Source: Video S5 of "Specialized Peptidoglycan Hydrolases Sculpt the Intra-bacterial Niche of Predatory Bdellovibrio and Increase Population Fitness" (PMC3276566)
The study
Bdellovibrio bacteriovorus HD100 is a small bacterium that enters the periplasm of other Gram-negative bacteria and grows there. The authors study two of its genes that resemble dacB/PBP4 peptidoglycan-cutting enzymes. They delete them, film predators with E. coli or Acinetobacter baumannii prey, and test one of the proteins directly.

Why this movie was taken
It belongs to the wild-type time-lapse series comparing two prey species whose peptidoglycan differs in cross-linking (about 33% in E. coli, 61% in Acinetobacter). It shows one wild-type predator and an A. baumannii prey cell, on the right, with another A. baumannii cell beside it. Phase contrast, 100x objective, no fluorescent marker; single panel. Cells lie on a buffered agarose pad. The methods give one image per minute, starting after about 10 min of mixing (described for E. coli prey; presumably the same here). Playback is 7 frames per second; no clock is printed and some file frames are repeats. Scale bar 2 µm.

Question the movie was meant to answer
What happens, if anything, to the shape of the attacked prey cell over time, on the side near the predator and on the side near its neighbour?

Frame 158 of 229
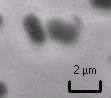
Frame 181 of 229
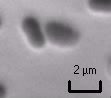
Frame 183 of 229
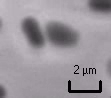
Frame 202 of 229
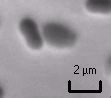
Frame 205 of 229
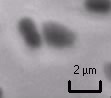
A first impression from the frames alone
The neighbour-facing pole becomes a flat face parallel to the neighbour while a thin gap stays open. Seen in the frames: this pole is convex through about frame 150, then broad and flat from about frames 163-176. It follows the neighbour's flank to the end, and a bright strip remains between them. Inference: the softened wall may bulge until the neighbour limits it, as a passive mould. That would suggest the prey envelope became compliant enough to be shaped by weak external forces. The persistent strip could be a phase halo over true contact, a capsule or other extracellular layer (many A. baumannii strains have capsules), or real free space. In the last case the flat face would be a retained shape or uneven wall cutting.

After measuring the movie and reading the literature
Attacked prey flattens beside its neighbour, as published
In the one Acinetobacter cell filmed, the end facing a neighbouring cell goes from round to nearly flat while a Bdellovibrio enters from the other end, which is what the authors reported; whether the neighbour presses it flat, and whether the thin lighter line between the cells is real space, was not tested.

This is the result for which the movie was published, seen here in 1 of 1 prey cell. The cause is not tested: no replicate, neighbour-removal or force data exist, and the isolated control is mixed.

The flattening itself is real. There are 64 distinct images. The curvature of the end facing the neighbour has a median of 2.0-2.6 per um up to frame 134, falls from about frame 139, and has a median of 0.58 over frames 171-200. It is below 1.2 in 13 of 18 late images and 1 of 37 early ones; 7 of the 18 still overlap the early range, mostly blurred images. Synthetic round poles of the swollen prey's width stay at 1.09 or more at the measured blur, though a wide-gap, wide-blur phantom reached about 0.8.

A scan in all directions shows where the broad stretch lies. Towards the neighbour the edge widens from 0.65-0.75 to 0.92-0.99 um, and a corner appears on the prey's own long axis. That favours limitation by the neighbour. I withdraw the slope of the fitted face as evidence, because early images and round phantoms give the same value.

Several measurements speak against a special neighbour effect. The prey is flatter still on sides with no neighbour, 0.2-0.4 per um. The isolated prey of Video S2 keeps convex poles, but has flat sides and also broadens at the comparable place, by about half as much. The neighbour is not pushed away. I put confinement by the neighbour at about 0.6 and uneven rounding at about 0.3.

The lighter strip is a local maximum, still darker than background, and its width of about 0.2 um follows focus. Phantoms in contact mostly predict a darker strip; the nearest match is a separation of about 0.1-0.2 um. But the authors sharpened and smoothed the frames, so contact, a capsule and free space cannot be told apart.

The paper states that invaded Acinetobacter is malleable and deforms in contact with another cell, and the caption names the left side. Figures 2, 3, S1, S3, S5 and S7 do not measure it. In the mutant movie S4 the predator is still outside at the end, and the E. coli cells of S6 merge, so neither tests the claimed contrast. What is left as new is a measurement, not a finding.

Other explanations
1) Ordinary uneven rounding or retained shape that happens to face the neighbour: supported by flat stretches elsewhere in S5 and on isolated S2 prey; against it, the corner on the prey axis and the convex S2 poles. About 0.3.
2) Focus, halo or sharpening producing the flat look: focus changes the numbers and 7 of 18 late values overlap the early range; against it, the flattest values come in sharp images, and a check phantoms of a round pole do not go below 1.09 /um. Wide-blur, wide-gap phantoms in a check do reach about 0.8. About 0.1.
3) Strip as contact seen through blur and sharpening: Methods say 'sharpen' then 'smooth'. Against: phantoms in contact give a darker strip (mostly -33 to -56 % of contrast; -23 to -26 % only with halo at the narrowest blur) than the sharp late images (about -19 to -24 grey levels, roughly a fifth to a quarter of contrast). 
4) Strip as real separation of about 0.1-0.2 um, empty or filled by capsule: nearest phantom match at the measured blur (20-80 edge 0.27-0.33 um, about 0.14-0.2 um sigma), but this depends on the assumed edge shape and ignores the real sharpening. 3 and 4 cannot be separated.

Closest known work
PMC3276566 (opened in passages, not whole): same movie, same flattening, same cause. Left as new: only a curvature measurement, plus the remark that the strip is unresolved; neither is a new finding. PMC4876506, PMC10127604, PMC11003981: search openings only, not opened; prey-wall modification and bdelloplast shape, no neighbour moulding in what was shown. AFM study (ref 34): known only through the source's citation.

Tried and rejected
Face slope as proof of alignment: withdrawn, because early images and round-pole phantoms give the same slope. My first statement that touching phantoms match the strip equally well: narrowed, since contact usually predicts a darker strip. Gap appearing to reopen by about one pixel at flattening (0.12 at frames 100-114, 0.20 at 146-154, similar sharpness): reported, not interpreted; it does not help a simple pressing account. First S2 direction scan was noisy and used another routine; replaced by the same routine on S5, S2 and S4. S6 outlines rejected. A check print was cut at the widest blur.

